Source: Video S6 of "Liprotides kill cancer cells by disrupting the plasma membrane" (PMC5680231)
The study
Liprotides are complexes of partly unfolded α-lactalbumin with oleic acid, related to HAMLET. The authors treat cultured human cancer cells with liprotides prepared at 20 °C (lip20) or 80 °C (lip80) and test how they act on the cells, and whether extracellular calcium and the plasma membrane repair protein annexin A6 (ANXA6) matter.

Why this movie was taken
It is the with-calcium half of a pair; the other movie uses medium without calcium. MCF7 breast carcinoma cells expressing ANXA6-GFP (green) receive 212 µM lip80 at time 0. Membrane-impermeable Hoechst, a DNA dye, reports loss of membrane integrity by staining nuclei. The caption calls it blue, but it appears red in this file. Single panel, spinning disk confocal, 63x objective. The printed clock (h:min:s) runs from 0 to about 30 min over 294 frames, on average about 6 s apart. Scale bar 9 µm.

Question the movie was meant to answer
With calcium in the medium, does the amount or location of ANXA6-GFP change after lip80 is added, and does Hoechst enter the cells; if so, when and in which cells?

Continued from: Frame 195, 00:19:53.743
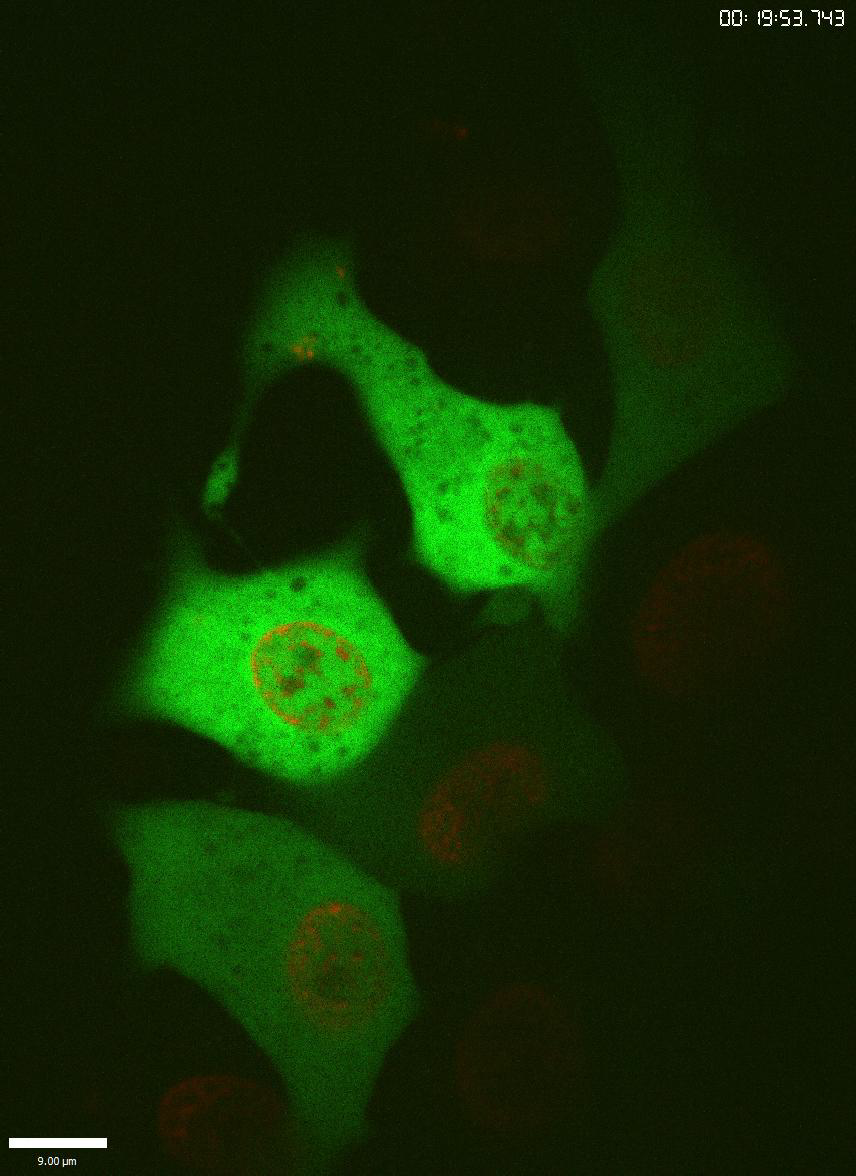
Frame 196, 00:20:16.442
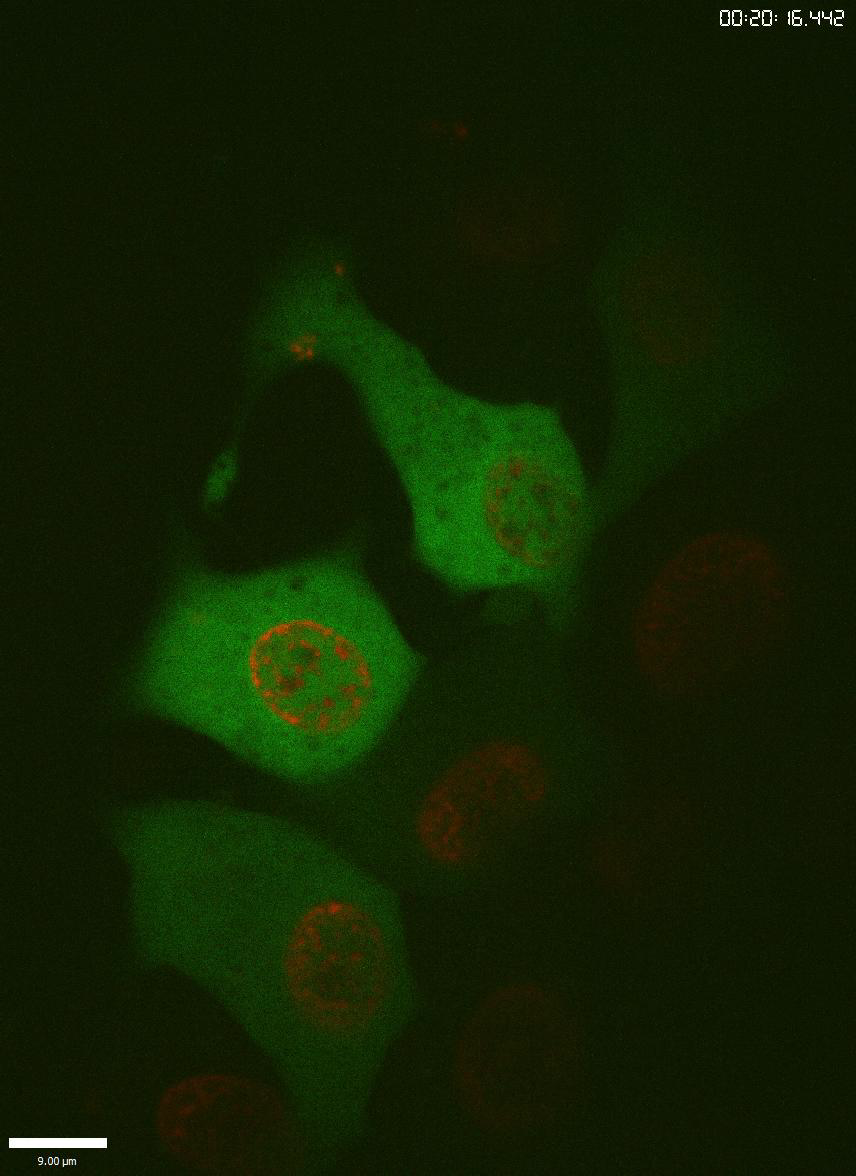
The cells have probably changed little in these 23 seconds. ANXA6-GFP loses about half its brightness in every expressing cell, with cytosol, nuclei and the swollen part of the upper cell's process all falling together. This repeats the shared drop near 16:47, which reversed within six seconds, so a change in illumination or detection is again more likely than simultaneous leakage. ANXA6 still fills cytosol and nuclei, with no rim or cap at the plasma membrane.

Hoechst seems to strengthen on the middle cell's nuclear rim and clumps and in the lowest nucleus, but the nuclei of cells with little ANXA6-GFP hardly brighten. Those nuclei serve as an internal control: most of the apparent gain is dye unmasked from overlapping GFP, while true entry stays slow, with no sudden rupture. The fine thread from the upper cell's process to the middle cell is no longer visible; at this lower signal, detachment cannot be told from dimming. Cell outlines otherwise hold.

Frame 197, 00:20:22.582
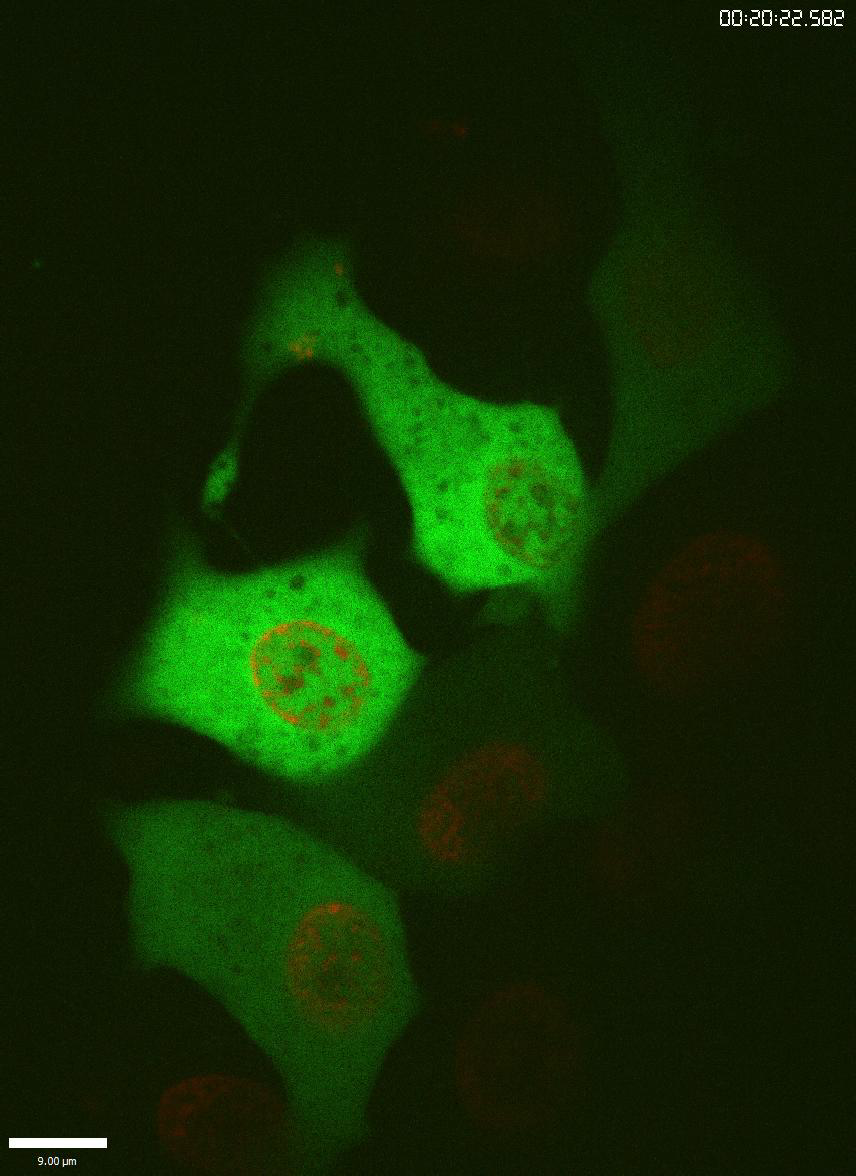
The cells have probably not changed in these six seconds. ANXA6-GFP roughly doubles in all the expressing cells, in cytosol, nuclei and the upper cell's thin process alike, just as it rebounded near 16:53. A change in illumination or detection again explains this better than new protein or recruitment, and it shows that the preceding drop was not leakage of ANXA6.

The stronger signal settles one open point: the fine thread from the upper cell's process toward the middle cell is visible again, so its disappearance was dimming rather than detachment. Vacuoles that exclude ANXA6 also reappear clearly in the upper and middle cells, so they persist at 20 minutes. ANXA6 still forms no rim or cap, which argues against broad, sustained recruitment to the plasma membrane.

Hoechst stays in the same nuclei with no clear gain. It looks weaker in the bright cells, probably because GFP overlaps it, so dye entry remains slow, without rupture.

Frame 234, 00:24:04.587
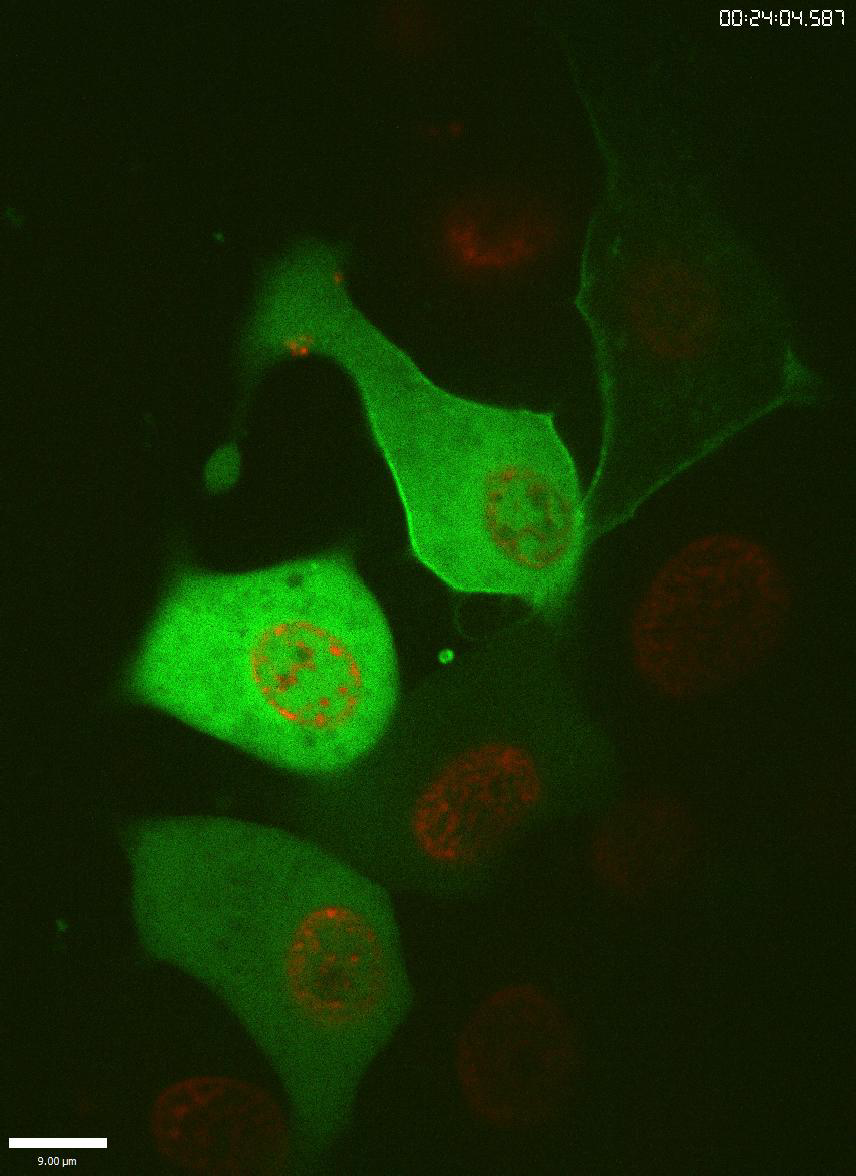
ANXA6 now moves onto the plasma membrane cell by cell, the clearest sign so far of a large cytosolic calcium rise. The dim neighbour beside the upper cell responds first, between about 21:10 and 21:35: its cytosol clears as a thin, lasting rim forms, and a few weak internal puncta follow. A lobe of similar dim brightness under the upper cell, probably part of this neighbour, clears at the same moment and swells into a thin-walled loop. The upper cell follows after 23:28, gaining a sharp rim while its cytosol and nucleus lose about a fifth of their ANXA6, so existing protein is redistributing. Whole-edge recruitment suggests widespread calcium entry rather than one wound; it does not prove repair.

The middle and lowest cells stay cytosolic despite Hoechst-stained nuclei, so slow dye entry need not bring enough calcium to move ANXA6. This also makes large calcium entry a less likely cause of the earlier nuclear leak.

From about 23:22 Hoechst surges in a nucleus above the upper cell, in a cell without visible ANXA6-GFP. It more than doubles within 50 seconds, and a second nucleus beyond it starts to rise too. This suggests abrupt membrane failure there, unlike the slow leaks elsewhere.

The middle cell retracts its pointed tip, leaving an ANXA6-rich strand that rounds into a small ring, probably a shed membrane fragment. The thread to the upper cell's process disappears while overall brightness holds, so it has probably broken.

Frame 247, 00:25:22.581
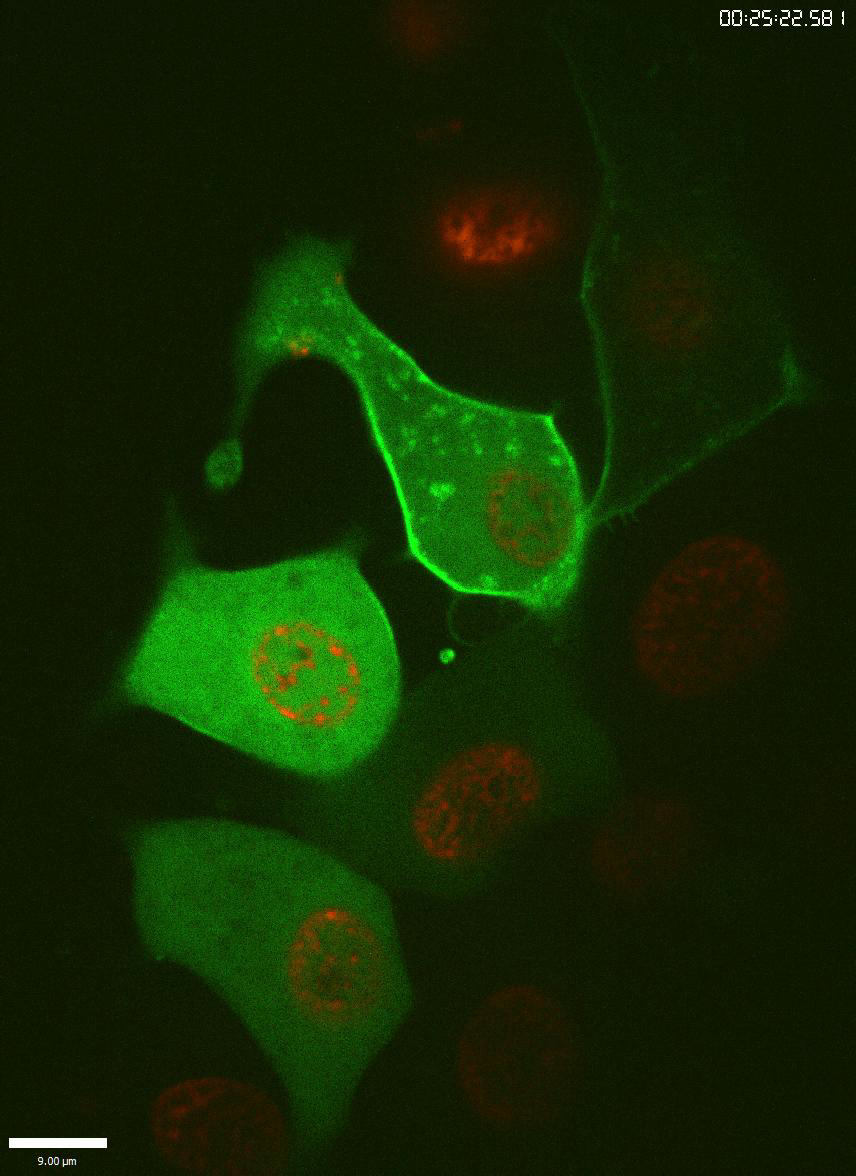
The upper cell's calcium rise probably deepens, because ANXA6 now binds internal membranes as well as the plasma membrane. The rim brightens first while cytosol and nucleus dim. From about 24:40 the first internal spots appear, and within about 40 seconds puncta and small clusters fill the cytoplasm. The order suggests that the plasma membrane binds ANXA6 at lower calcium than these organelles do, or that calcium reaches them later. They are probably late endosomes or lysosomes: in other cells a calcium ionophore moves ANXA6 to the plasma membrane and to vesicles that partly carry the late endosomal marker CD63 (PMC10241516), though membrane taken in during repair is possible. Nuclear ANXA6 falls with the cytosol, so it can apparently still leave the nucleus. The swollen part of the thin process also gains a rim.

The middle cell now begins to respond: its cytosol and nucleus lose about a fifth of their ANXA6 as a faint rim forms along its right and lower edges. The lowest cell remains cytosolic. Hoechst nearly triples in the nucleus above the upper cell and climbs as steeply in a second nucleus beyond it, both in cells without visible ANXA6-GFP, but rises only slowly elsewhere. Recruitment therefore does not signal sudden dye entry, and repair remains unproven.

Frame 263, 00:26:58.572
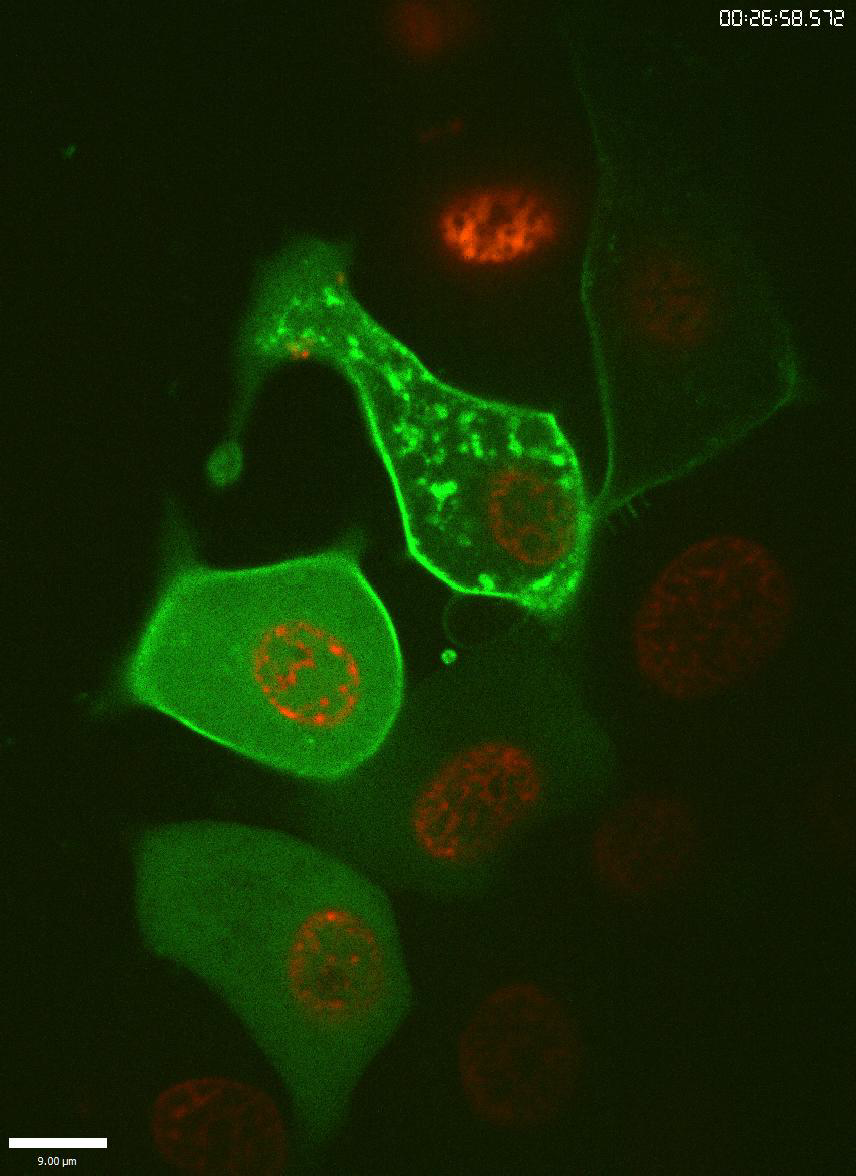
The middle cell now undergoes the recruitment the upper cell went through earlier, so its cytosolic calcium has probably risen across the whole cell. Its faint ANXA6 rim strengthens first along the edge facing the upper cell, then extends around most of the outline by about 26:40, while cytosol and nucleus dim together. A tiny internal spot appears below the nucleus by 25:58, after the rim, and a few faint clusters show in the cytoplasm at the end, the start of the upper cell's rim-then-organelle order.

In the upper cell, ANXA6 keeps loading onto internal membranes: puncta enlarge and brighten, some partly outlining dark vacuoles, as the remaining cytosolic and nuclear pool drains. This sustained binding suggests calcium stays high, with no sign of the release expected after successful resealing.

The lowest cell stays cytosolic although its nucleus is Hoechst-stained, so timing remains cell-specific. Hoechst climbs by a further two-thirds or more in the nucleus above the upper cell and by about a third in the dim neighbour with the rim; the middle, upper and lowest nuclei gain less, but still gain, so dye keeps leaking into cells whose membranes carry ANXA6. No responding cell ruptures visibly.

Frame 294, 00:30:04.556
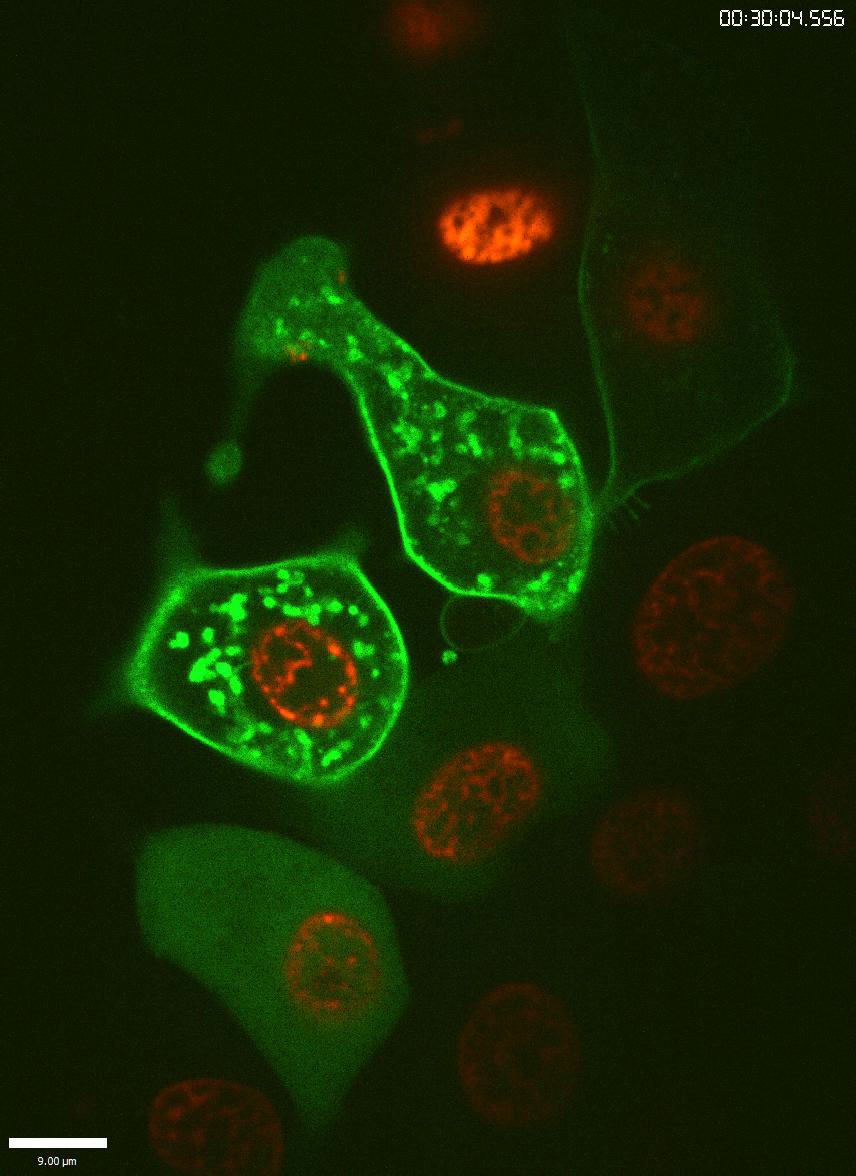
The middle cell now completes the upper cell's sequence, with ANXA6 loading onto internal membranes after the rim. The faint spots already present at 26:58 multiply through 28:34, then brighten quickly into round bodies and clusters by 29:34 as cytosol and nucleus drain to a small fraction of their earlier level. Existing protein is therefore moving, including out of the nucleus, with no need for new ANXA6. This second clear case supports plasma membrane first, organelles later, probably as calcium climbs; the bodies could be late endosomes, lysosomes or the earlier vacuoles.

ANXA6 stays bound in the upper cell and on the dim neighbour's rim, so calcium has probably not returned to rest. The thin-walled loop under the upper cell persists; because it formed together with the dim neighbour's rim, it is probably a swollen lobe of that cell rather than a bleb of the upper one. The lowest cell remains cytosolic to the end, despite its Hoechst-stained nucleus.

Hoechst rises by about half again in the nucleus above the upper cell, and proportionally even faster in the dim neighbour with the rim, whose staining grows by nearly three-quarters in three minutes. The upper nucleus gains about a third and the middle and lowest nuclei a little over a tenth. Recruitment has not stopped dye entry, so successful repair remains unproven at 30 minutes.

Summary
Lip80 is thought to load oleic acid into membranes; ANXA6, a calcium-dependent phospholipid binder, reports strong cytosolic calcium rises, while Hoechst reports dye-permeable membranes. For about five minutes the MCF7 cells kept ANXA6 cytosolic and largely excluded Hoechst. ANXA6 then entered nuclei within a minute or less per cell: the middle cell from 6:02, the dim neighbour beside the upper cell just after 9:00, the lowest by 10:02 and the upper mostly by 10:14. Hoechst staining began at about five to six minutes in the lowest and middle nuclei and at about 10 in the upper, then spread gradually while ANXA6 was retained, which fits small leaks better than rupture. Vacuoles swelled, edges smoothed and the cells retracted.

ANXA6 then moved to the plasma membrane cell by cell: the dim neighbour (21:10–21:35), the upper cell (after 23:28), and the middle cell (rim from about 24:45). Internal membranes followed clearly in the upper cell (from 24:40) and the middle cell (from about 26:58) as cytosol and nucleus drained, probably as calcium climbed. The lowest cell stayed cytosolic to 30:04.

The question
ANXA6-GFP clearly changes location: the 20:16 frame shows it cytosolic and nuclear, and 30:04 shows rims in three cells plus bright internal clusters in two. The lowest cell and the dim cell beside the middle one do not respond. Amount shows no convincing change, since the shared brightness jumps look instrumental. Hoechst does enter, from about five to six minutes in the lowest and middle cells, clearly in several by 15:43 and in most visible nuclei by 30:04. It rises abruptly only in two nuclei of cells without visible ANXA6-GFP, from about 23:22. In the paired movie without calcium (Video S7), ANXA6 also enters nuclei, at about seven to nine minutes, but no rim forms: all three bright cells suddenly lose their ANXA6-GFP between about 16 and 22 minutes, and their nuclei become strongly stained. Membrane recruitment therefore appears to need calcium, and with calcium none of the ANXA6-GFP cells here lost the protein by 30 minutes. That fits protection, but dye entry never stopped, so successful repair is not shown, and each movie holds only a few cells.

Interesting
1. The nuclear barrier to ANXA6 fails about 12 minutes or more before its recruitment, and it also fails without calcium in the medium (Video S7). Calcium entry is therefore not required; lip80 may damage pores or the envelope, though calcium released from stores could contribute. I am confident in the entry, unsure of the cause. Test with an inert nuclear-excluded protein, a lamina marker and a calcium indicator with stores emptied.

2. ANXA6 binds plasma membrane first and organelles later in two cells, with weak puncta after the rim in a third. This could reflect different calcium affinities, or late organelle damage. A calcium ionophore also sends ANXA6 to the plasma membrane and to vesicles, some CD63-positive (PMC10241516). The order is fairly secure; the organelles' identity here is a guess. Test with LAMP1 or endosome markers, a calcium indicator and stepped ionomycin-calcium doses.

3. Dye entry and ANXA6 recruitment are uncoupled: the lowest cell stains without recruitment, and the middle cell, among the brightest ANXA6-GFP expressers, had the strongest staining until about 24:40. ANXA6-GFP therefore does not keep the dye out, although the only two abrupt surges were in cells without visible ANXA6-GFP. It may limit large holes rather than small leaks. The uncoupling is clear; protection is speculative. Test by measuring calcium, dye entry and ANXA6 level in many cells, with knockdown and rescue.

